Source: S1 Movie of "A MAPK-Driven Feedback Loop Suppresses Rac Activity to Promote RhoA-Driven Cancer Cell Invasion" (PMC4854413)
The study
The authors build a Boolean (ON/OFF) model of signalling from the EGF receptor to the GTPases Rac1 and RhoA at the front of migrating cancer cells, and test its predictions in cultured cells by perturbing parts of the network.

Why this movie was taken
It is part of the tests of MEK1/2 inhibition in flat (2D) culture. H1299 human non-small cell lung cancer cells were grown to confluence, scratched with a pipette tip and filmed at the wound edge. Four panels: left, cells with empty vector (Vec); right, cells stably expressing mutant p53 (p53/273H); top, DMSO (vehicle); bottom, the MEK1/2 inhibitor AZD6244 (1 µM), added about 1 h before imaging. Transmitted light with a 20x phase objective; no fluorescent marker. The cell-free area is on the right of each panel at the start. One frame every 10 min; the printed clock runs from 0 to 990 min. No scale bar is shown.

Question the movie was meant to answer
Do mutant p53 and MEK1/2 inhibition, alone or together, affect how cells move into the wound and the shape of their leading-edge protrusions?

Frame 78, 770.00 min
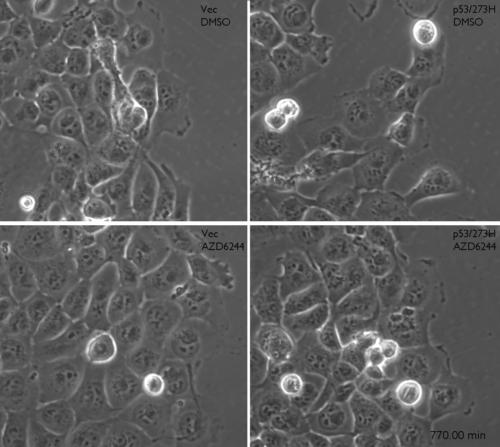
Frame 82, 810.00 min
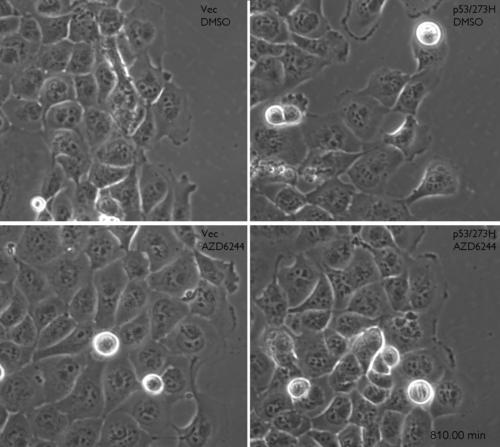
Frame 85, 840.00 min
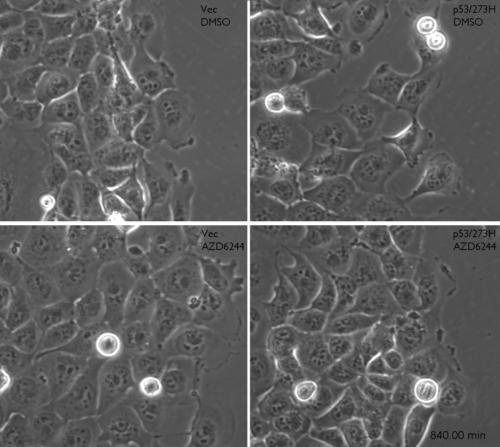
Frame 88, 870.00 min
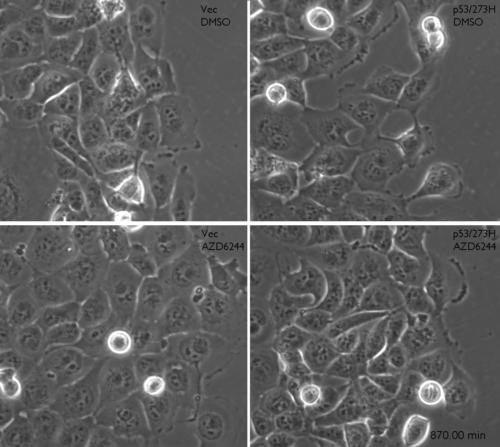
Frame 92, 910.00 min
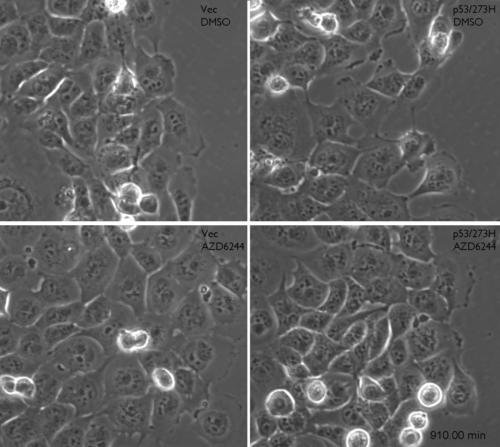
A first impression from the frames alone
A delayed mitotic cell seems to turn its spindle by about 90° before dividing. Seen: from 760 to 870 min the bars inside the sphere run parallel to the wound edge. If they mark the metaphase plate, the daughters should separate toward and away from the wound. At 900-910 min the bars are replaced by a central ring-like figure, and by 930 min the two daughters lie one above the other along the wound edge. Inference: the plate may have tipped to face the viewer, so the whole spindle rotated late, during the roughly 170 min delay. The notes left open whether the plate rotated or dispersed; the division axis favours rotation. In other cells, cortical dynein and retraction-fibre or neighbour cues can orient spindles; a weak or changing cue could prolong turning. Daughters rolling against each other after cleavage is the main alternative.

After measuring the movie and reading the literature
Delayed dividing cell may turn its spindle
One cancer cell that stayed rounded for about 170 minutes rocked its internal bars (probably its chromosome plate) from side to side, lost them, and then split far from the direction the earlier bars predicted; plate-turning of this kind is already known, and one unlabelled cell cannot show its cause.

When a cell divides, its chromosomes line up in a plate and the daughters separate at right angles to it. Did one slow-dividing cell at the wound edge turn its spindle before splitting?

Two limits come first. There is no depth and no DNA label, so tipping of the plate cannot be tested. And the rule that bars predict the division axis is only moderately supported: by a fixed rule, 2 of 7 other divisions fall within 15 degrees (median 32). Choosing the clearest late bars gives 5 of 11, a choice made after the fact. The target's 74 degrees is the largest of the 8.

The observation itself stands for this one cell. It is round from about 750-760 min and cleaved at 930 min. Its bars are not fixed along the wound edge; they rock: 63 degrees at 770 min, 102 at 810, 63 at 850, about 120 at 880. The rocking far exceeds error in the clearest frames (SD 2-3); the last swing is noisy (SD 31). From 890 to 920 min a dark roundish figure replaces the bars. At 930 min two bodies lie on an axis of 69 degrees. Earlier bars predicted an axis 58-90 degrees away; the last visible bars miss by 36.

The best reading, at about 0.5, is a spindle, or whole cell, that rocked in plane, turned further, and probably tipped toward the viewer. One neighbour in the same panel also appears to turn its bars by about 40 degrees and divide by the later angle, on noisy readings. The disc alone is weak evidence: it also appears in a Vec + AZD6244 cell, and a mutant + DMSO cell loses its bars too. Turning of daughters after cleavage is real: this pair turned about 97 degrees in the next 60 min, ending near the axis first predicted. To explain the 930-min axis, most of a right-angle turn must fit with cleavage in one 10-min gap, which is possible. A disordered or three-way division is also open: the lower body is briefly two-lobed, and S3 has one clear three-way division.

The source paper reports migration and protrusions, not mitosis. Plate rotation followed by off-plane division is published, including brightfield video in cells without IP3 receptors, and human spindle rotation is known. MEK inhibition elsewhere normalised division symmetry. Only the setting would be new, and one cell cannot implicate drug or mutation. DNA and spindle-pole labels in 3D at 1-2 min would settle it.

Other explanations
1) Daughters turned during or just after cleavage from the original axis, before f94: 0.25. FOR: the pair turns about 97 degrees from f94 to f100; other pairs turn too (U 30 in 20 min, B about 38 in 10 min), and the target itself jumps about 60 between f96 and f97 on hand-read centres of a changing outline. AGAINST: f93 is still one sphere, so most of a right angle would have to occur along with cleavage in one 10-min gap; it does not explain the bars vanishing 40 min earlier.
2) Plate dispersed or multipolar (cohesion fatigue, rosette, three-way): 0.15. FOR: long delay; the lower body is a two-lobed crescent at f95-96 and its left part fades at f97; 1 clear three-way division in S3, f8 near (90,295). AGAINST: only two bodies by f98-100.
3) Defocus or optics produce the disc, and the bars poorly report the plate: 0.1 alone, probably a contributor otherwise. FOR: bars give way to a disc or blur in 2 other cells, B (Vec+AZD, f85-89) and C (mutant+DMSO, f82-84); B's f81 bars, 100 min before f91, were within 11 degrees of the predicted axis, although its f82 reading is off by 84 (SD 15); calibration median 32. AGAINST alone: does not make bars rock smoothly.
4) Whole-cell rolling while carried about one diameter (406 to 431 px): may explain the rocking, not the late change at a fixed position.
5) Splice, repeated frame or drift: not seen; motion and clock continuous.

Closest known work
Nearest: PMC7758162 (opened). HEK cells lacking IP3 receptors; brightfield Video S1 shows the metaphase plate rotating and the cell then dividing perpendicular to the substrate, and labelled spindles rotate in horizontal and vertical planes. Same: plate turning in unlabelled cells, then off-axis division. Differs: knockout HEK, proven with labels, many cells; here one unlabelled H1299 cell. What is left as new is only the setting (H1299, mutant p53, MEK inhibitor, wound edge), from one cell.
PMC6597755 (opened in passages): says human spindles rotate with a bias from interphase shape; MARK2-kinase-dead HeLa cells show tumbled spindles. The spindle-rotation papers it cites (Corrigan 2013, Zulkipli 2018) were not opened.
PMC7614879 (opened in passages): Ras-ERK alters spindle alignment, division orientation and retraction fibres in MCF10A; a MEK inhibitor abolishes the division asymmetry and restores fibre number. This points to MEK inhibition NORMALISING such features, against a drug explanation.
PMC4958339 (opened in passages): fly wing disc; spindle angles vary widely and do not predict division until anaphase.
PMC12193269 (opened in passages): prometaphase shape and FAK-dependent force orient spindles.
PMC2289843 (abstract only): multipolar cancer divisions.

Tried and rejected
A structure-tensor orientation was pulled by the bright rim; replaced by a radial-mean-subtracted projection. All measurements against the reading in a check: fixed-rule deviations T 30, U 49, C 37, S3-2 37, S3-5 32; S3-0 69 and 56 (ratio 1.7-1.9); S3-6 87 (ratio 2.0, SD 16, although by eye the bars look near-vertical and the division horizontal); V f41 44; U f67 42; C f79 79 and f84 6 with unstable angles; B f82 84 and f85-89 28-76. Low ratio, off-centre position or non-round outline may explain several, but that is an after-the-fact excuse and they are not counted as support. Division axes use hand-read centres. Ring detection only located cells; no rates by condition are claimed, with one field per panel.

